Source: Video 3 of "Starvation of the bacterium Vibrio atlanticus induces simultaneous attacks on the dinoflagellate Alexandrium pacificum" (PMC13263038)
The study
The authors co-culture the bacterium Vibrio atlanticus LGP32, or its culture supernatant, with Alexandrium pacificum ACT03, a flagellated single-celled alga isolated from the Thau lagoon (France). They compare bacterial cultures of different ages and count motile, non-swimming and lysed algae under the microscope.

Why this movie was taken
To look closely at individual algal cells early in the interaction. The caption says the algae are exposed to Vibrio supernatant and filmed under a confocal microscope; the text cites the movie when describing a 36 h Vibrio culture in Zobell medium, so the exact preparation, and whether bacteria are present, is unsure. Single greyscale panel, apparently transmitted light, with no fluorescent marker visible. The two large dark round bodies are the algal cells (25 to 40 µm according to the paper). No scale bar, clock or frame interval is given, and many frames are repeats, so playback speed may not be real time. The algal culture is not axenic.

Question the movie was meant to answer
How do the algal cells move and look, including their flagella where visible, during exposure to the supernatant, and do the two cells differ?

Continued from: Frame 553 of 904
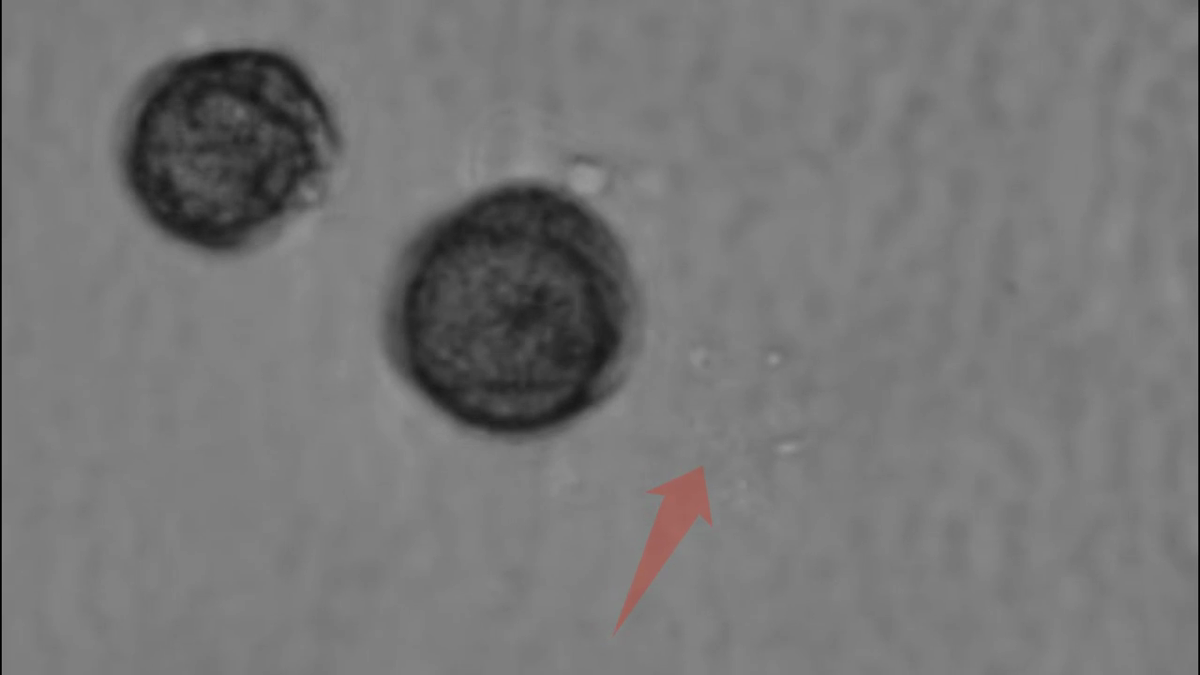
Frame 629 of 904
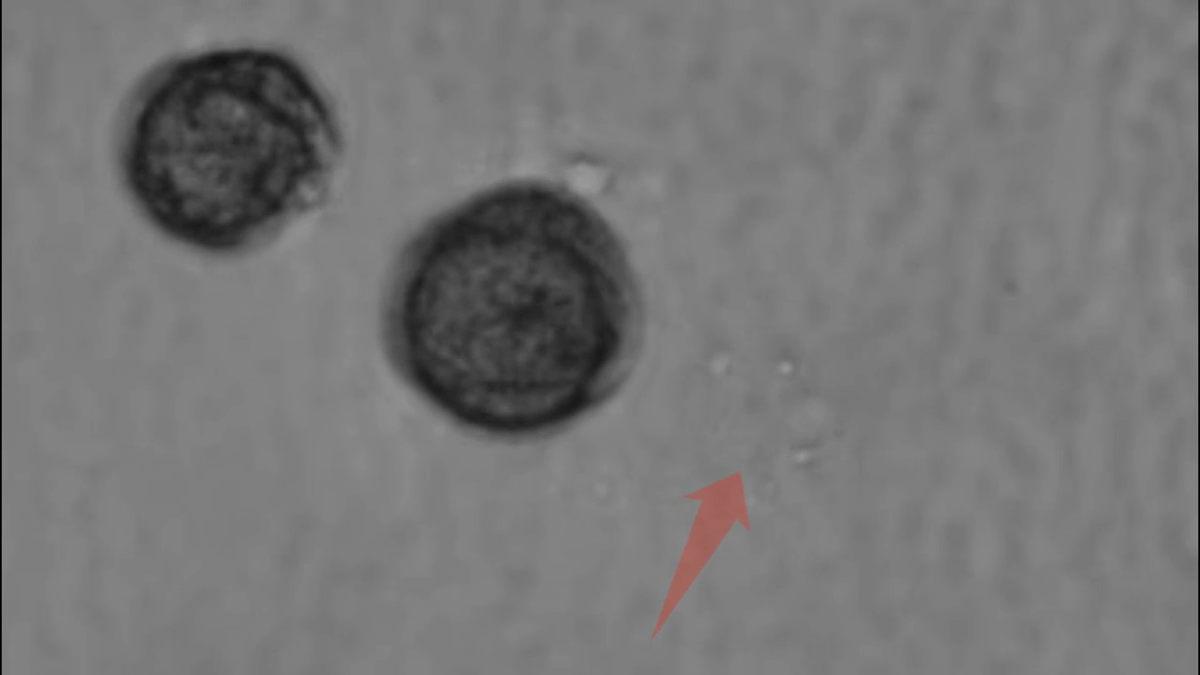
Both algal cells remain immobile while the loose material beside the larger one keeps drifting away, so this interval again shows transport past the cells rather than swimming. Neither cell turns or shifts. The larger cell's granular interior, paler rim and attached pale body persist, with no sign of leakage or rupture.

The drifting objects share a general direction but not a speed: the wisp beneath the larger cell travels about two to three times as far as the speck, and the small ring-like particle still gains on the speck. The elongated particle becomes compact partway through, and a faint rounded body comes into view near it. Tumbling and movement through focus explain both; the rounded body could be a membrane vesicle or mucus, but its origin is not seen.

The arrow advances about as far as the wisp, faster than the specks, yet no continuous strand or bending wave is resolvable at its tip. A shed flagellum carried passively remains possible but unproven. The smaller cell's strand is still not visible.

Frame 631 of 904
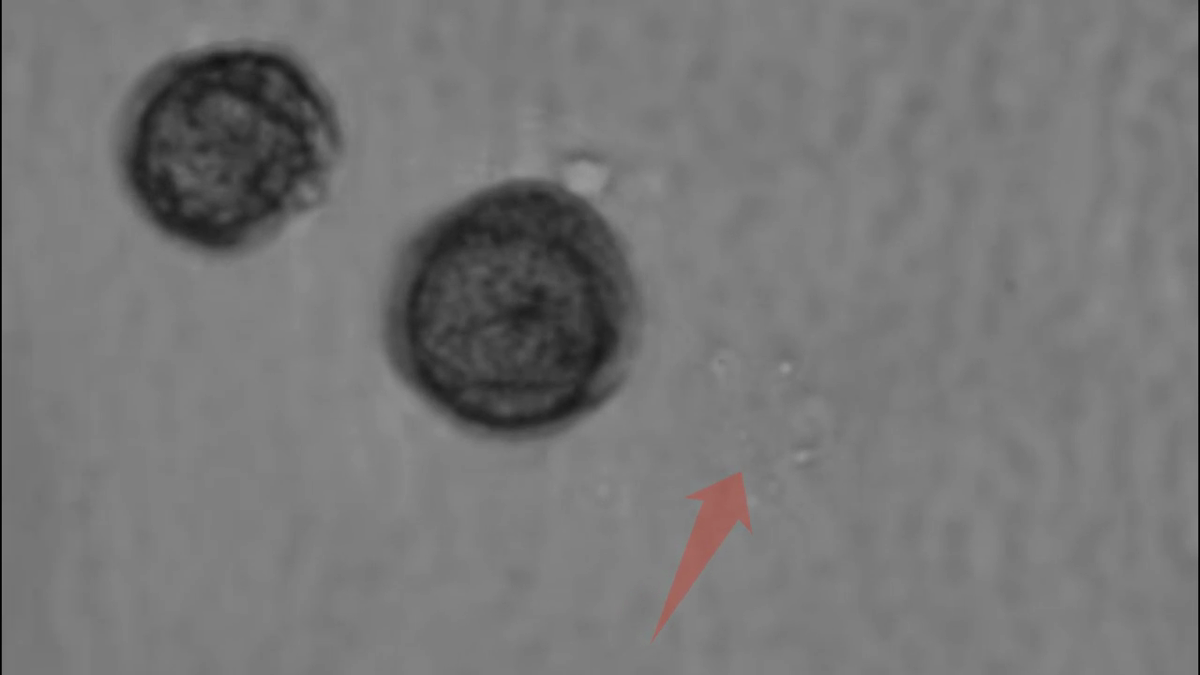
Neither algal cell visibly changes over these two frames. Both stay in place without turning, and the larger cell keeps its full, granular interior, paler rim and attached pale body, so there is no sudden rupture, discharge of contents or effective flagellar stroke. A faint streak across its interior looks slightly clearer, but compression could cause this, so it is not evidence of organelles moving.

The loose material beside the larger cell barely moves, as expected for slow drift over so short a time. The ring-like particle and a tiny dot just beyond the arrow look a little sharper. Either could be a vesicle, bacterium or debris passing through focus, and neither shows a swimming path. No strand links the dot to the cell, so it does not strengthen the case for a shed flagellum. The smaller cell's strand remains out of view.

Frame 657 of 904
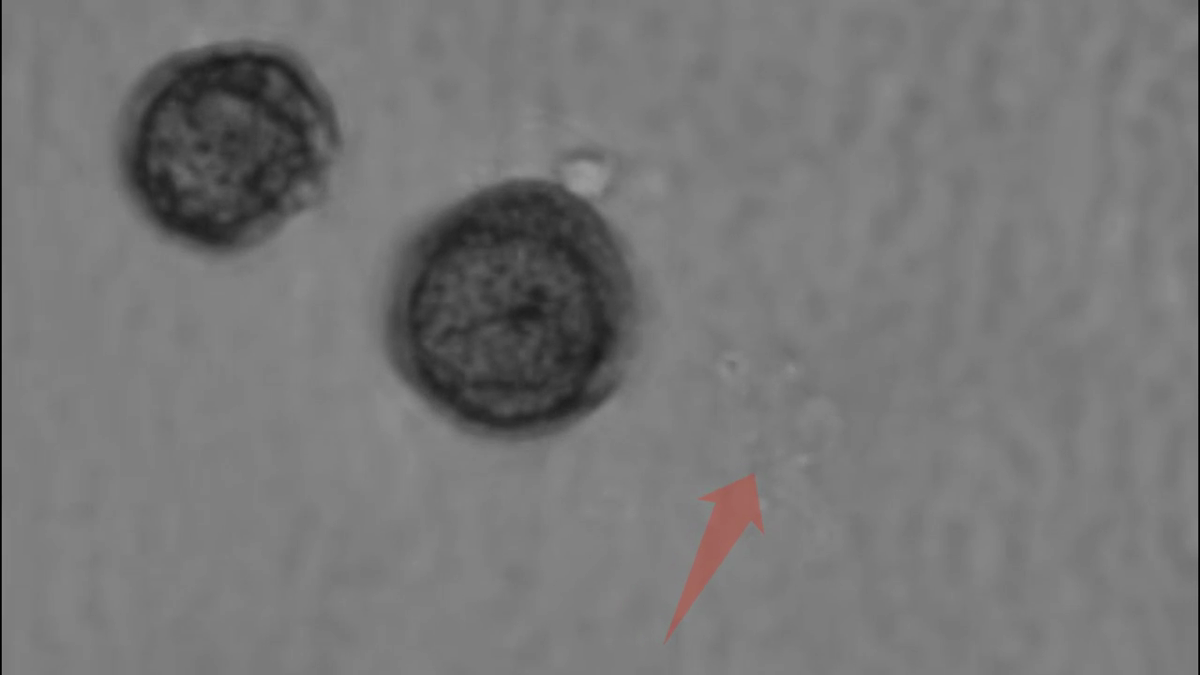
Both algal cells remain stationary and full while the loose material keeps drifting away from the larger one, so neither flagellar propulsion nor lysis is visible here. The smaller cell's notch and the larger cell's internal streak keep their orientation, which also rules out any visible spin. The pale body stays at the larger cell's margin as nearby objects move on, which still favours attachment.

The ring-like particle and the faint rounded body move slightly farther than the speck, again fitting passive transport at different depths. The elongated particle fades with little net displacement, and the wisp beneath the larger cell becomes almost impossible to see. Both are probably leaving focus rather than breaking down.

Just beyond the advancing arrow, faint material now looks somewhat drawn out. It could be a thin mucus strand, a membrane fragment or a detached flagellum, but it shows no repeated bend or link to the cell. The smaller cell's strand remains out of view.

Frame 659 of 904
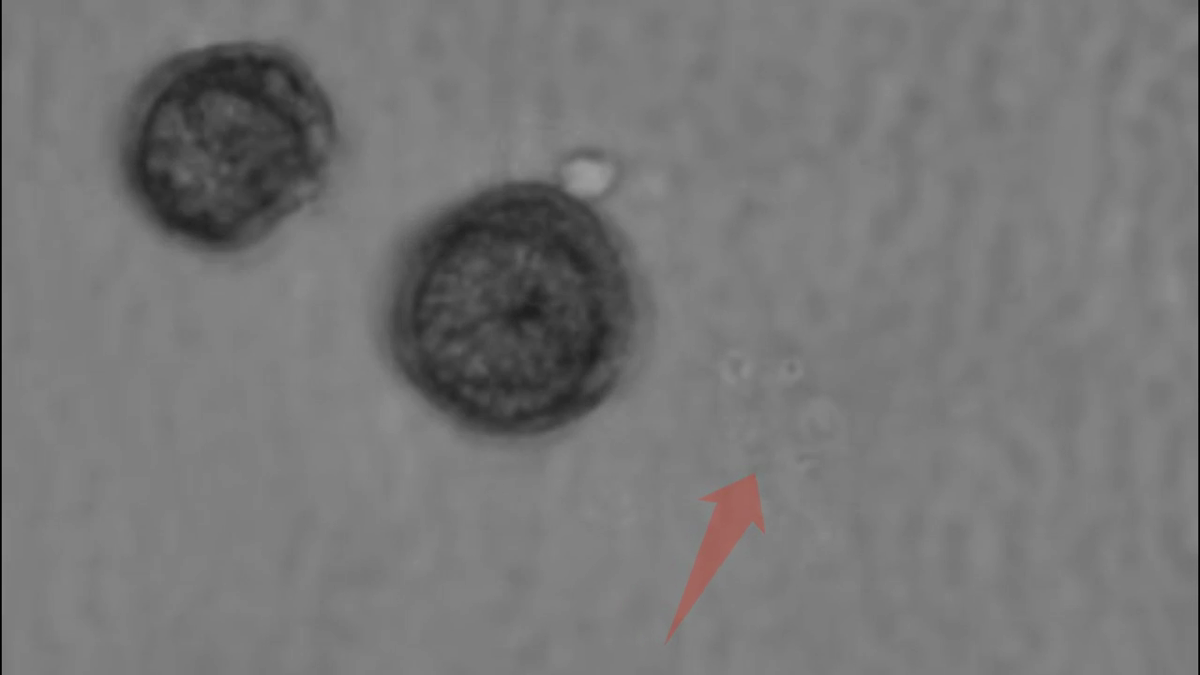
The two algae have probably not changed; the focal plane has shifted. Within two frames, granule patterns alter in both cells, the free particles beside the larger cell change contrast, and both cells move together by a trace without turning. Independent cytoplasmic responses would be unlikely to coincide this way, so this is neither organelle rearrangement nor a flagellar stroke. Both remain full, with no visible discharge.

The new plane does show which features depend on focus. In the larger cell, the line near one end almost disappears and the dark inner boundary looks softer and differently spaced from the rim. This weakens my earlier use of that line to infer that the cell had turned, and of the boundary to suggest contents drawn back from the theca.

The pale body is now rounder and more sharply outlined, still at the margin, as an attached bleb or vesicle might be. The material near the arrow looks more broken up, with no flagellar shape, and the smaller cell's strand is still not visible.

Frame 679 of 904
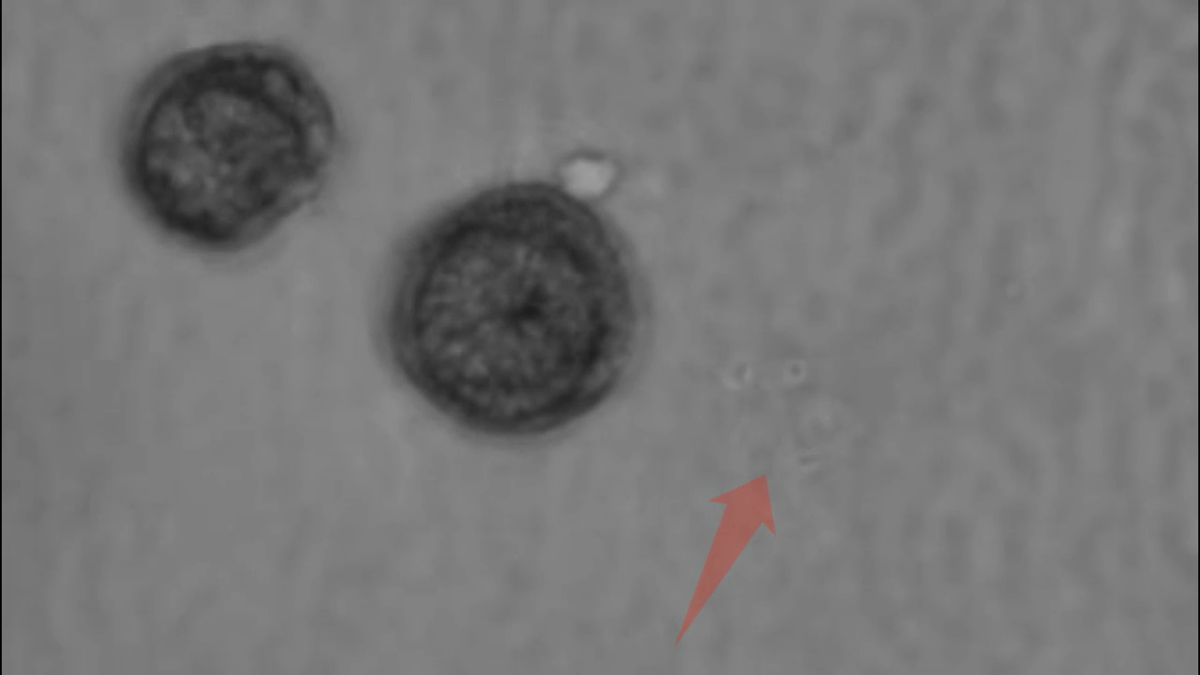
Neither alga visibly changes. With the new focal plane held, the granule patterns, the smaller cell's notch and the larger cell's full interior keep the same position and orientation. This supports reading the earlier abrupt change as a focus step, since a continuing cytoplasmic response would probably have altered the contents further. The pale body still sits at the larger cell's margin without clear growth or release. A broad darkening of the medium beside the smaller cell has no source at its surface and is probably uneven illumination or compression, not leaked contents.

The ring-like particle and the speck beside the larger cell creep slightly farther out, consistent with the slow passive drift seen before. The arrow advances more than either, but the faint material near its tip becomes harder to see and shows no continuous strand, bend or link to the cell, so a shed flagellum remains undemonstrated. The smaller cell's strand is still not visible.

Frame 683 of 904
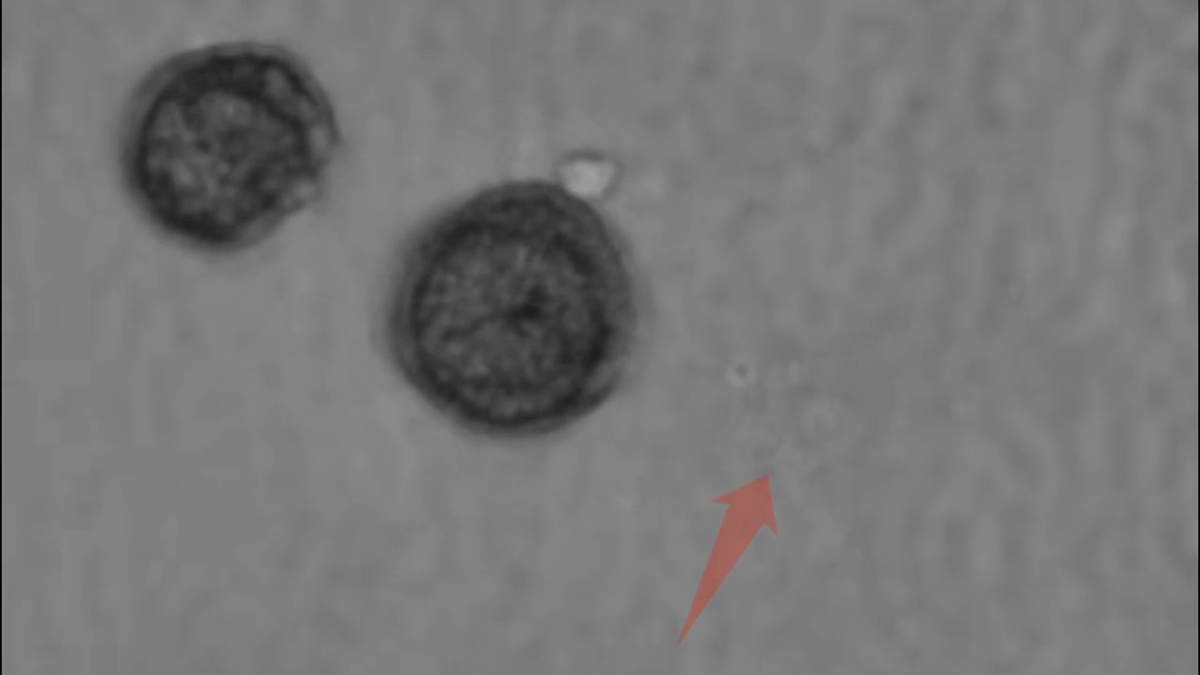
The two algae probably have not changed; a second, smaller shift in focus or compression best explains this interval. Over four frames the granule patterns sharpen slightly in both cells at once, and a dark line across the larger cell's interior becomes clearer again, while both cells keep their position and orientation. Neither turns, swims or empties, and the pale body stays at the larger cell's margin.

Of the free particles beside the larger cell, the speck and the elongated one nearly vanish almost in place, while the ring-like one becomes more compact. They are more likely leaving focus, or being lost to compression, than dissolving or swimming off. The darkening beside the smaller cell has faded without spreading, which further argues against leaked contents. Nothing near the arrow resolves as a flagellum, and the smaller cell's strand remains out of view.

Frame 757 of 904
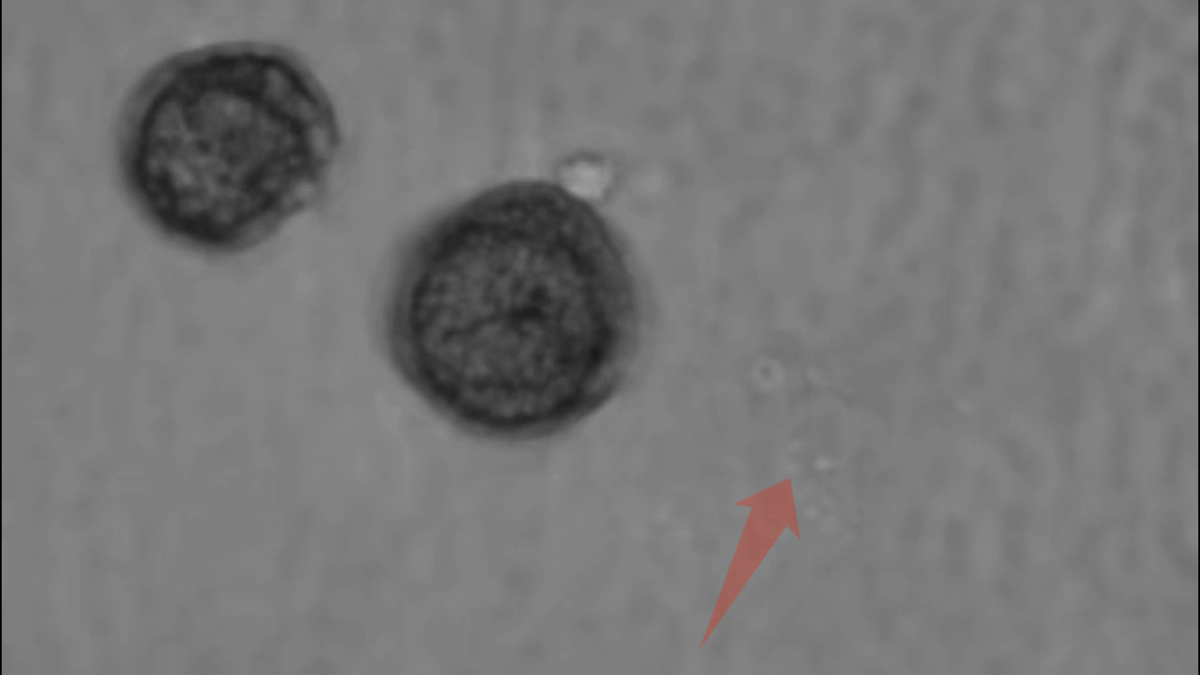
Both algae still neither swim, spin nor empty, while the loose material beside the larger cell is carried slowly outward. The ring-like particle moves about one and a half times as far as the speck, so they still ride at unequal speeds and the gap between them keeps closing. The speck, which had almost vanished, becomes visible again along the same drift, which supports loss of focus rather than dissolution.

Near the arrow, a faint rounded or looped outline persists for much of the interval and then fades, while a compact bright pair emerges beside the tip. The brighter member is probably the elongated particle seen before: it reappears on that particle's line of drift, at the speck's pace. It is therefore more likely returning to focus than newly released from the cell. A rod-shaped bacterium, a thecal splinter or a short flagellar piece could look like this. The larger outline could be a coiled flagellum, a thin vesicle or mucus. Without a continuous filament, a beat or a visible link to the cell, shedding remains a guess. The pale body stays at the larger cell's margin, and the smaller cell's strand is still not visible.

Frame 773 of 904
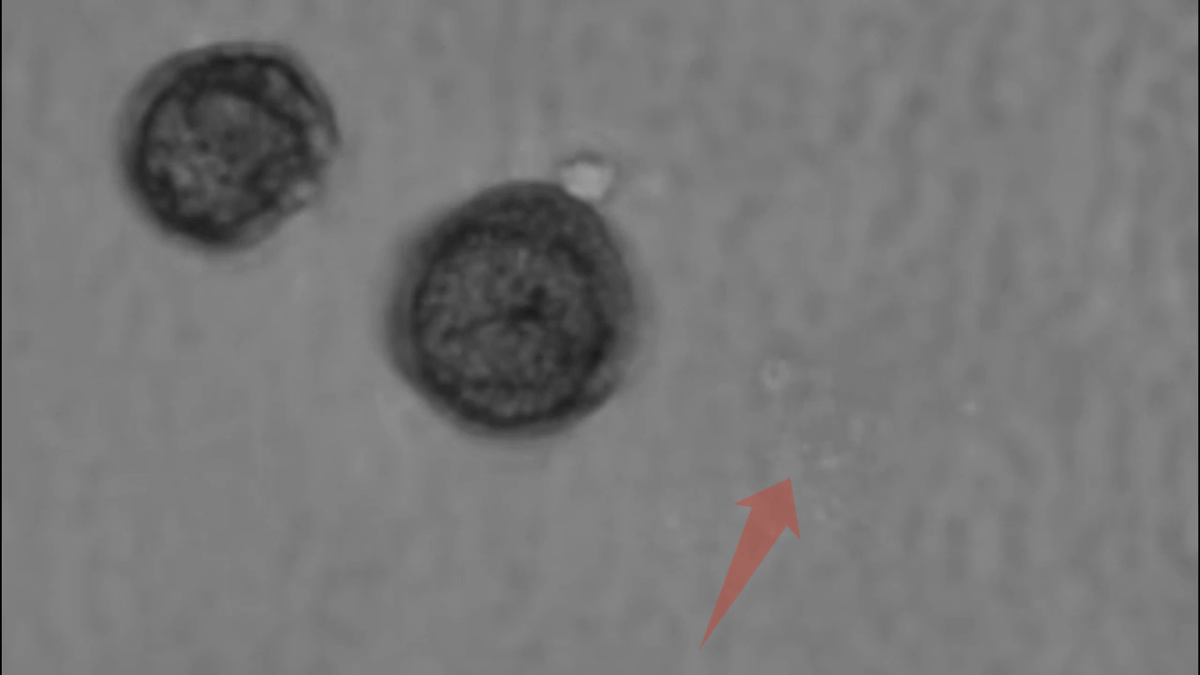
The larger cell's loose material barely moves, but a brief change of focus shows more of the structure near the arrow. A thin, nearly closed loop, about a third of the cell's diameter across, becomes clear abruptly at the start and is abruptly lost at the end. Each time, the granules of both cells and the nearby particles change as well. The apparent break-up into arcs and spots is therefore probably the loop leaving focus, not a structure falling apart.

The bright body on its lower rim is the elongated particle drifting as before, and its outer rim lies where the faint rounded body has been carried. The loop may thus be partly a chance overlap of separate objects. A detached flagellum coiled on itself could also look like this, as could the edge of a thin membrane vesicle or a mucus fragment. The loop does not visibly beat or connect to the cell, and its detachment was not seen.

The ring-like particle moves outward by a small amount, as expected for continuing drift. Both algae stay full and stationary, the pale body remains at the larger cell's margin, and the smaller cell's strand is still not visible.

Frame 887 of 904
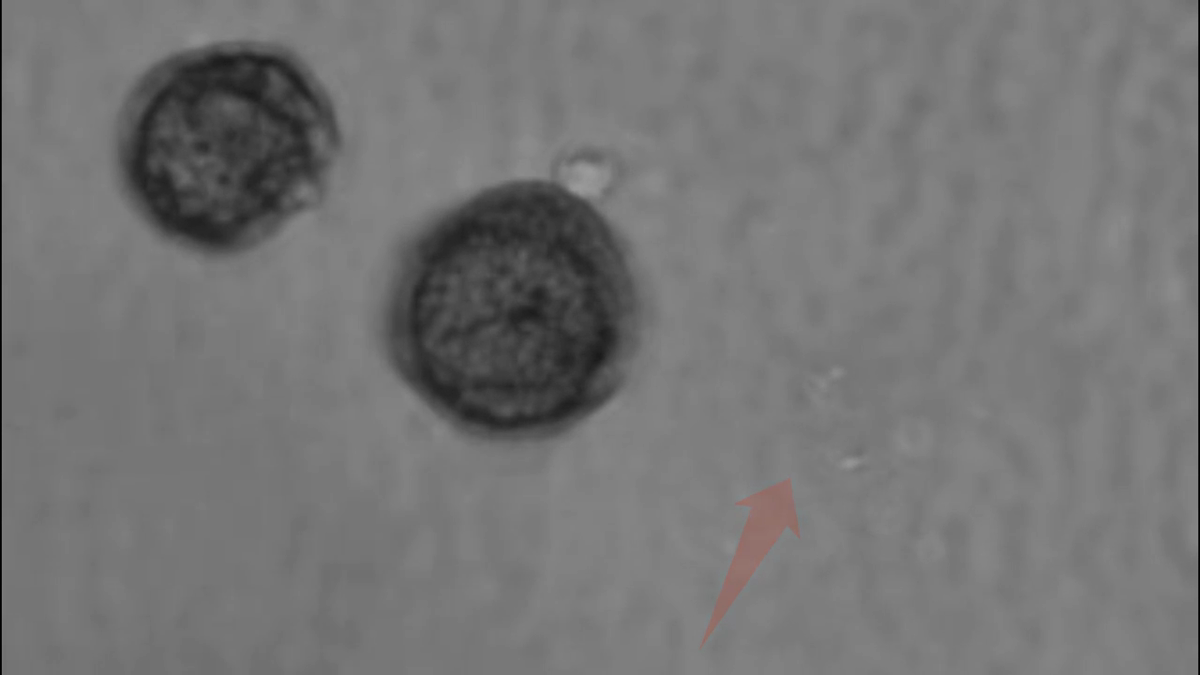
Both algae are still immobile and full, while the slow passive drift rearranges the fragments beside the larger cell. The ring-like particle travels two to three times as far as the nearby speck and almost catches it up, so the two end side by side as a few small, linked-looking spots. The ring itself fades and looks broken at times, but it has not simply split into these spots: the brightest is the speck, back in focus. Unequal drift of this kind fits objects carried at different heights above the glass rather than bound together by mucus.

The elongated particle near the arrow is again a clear, short rod moving at close to the speck's pace. It could be a bacterium, a thecal or membrane fragment, or part of a flagellum, but it makes no independent path. A faint ring beyond it moves outward faster and is probably the earlier faint rounded body back in focus, perhaps a vesicle or mucus droplet.

The looped outline does not clearly return, and nothing bends rhythmically or links to the cell, so a shed flagellum remains undemonstrated. The pale body's rim looks clearer, but it stays at the larger cell's margin without release. The smaller cell's strand is still not visible. The cells are immobile without visible lysis, though the cause needs an untreated control.

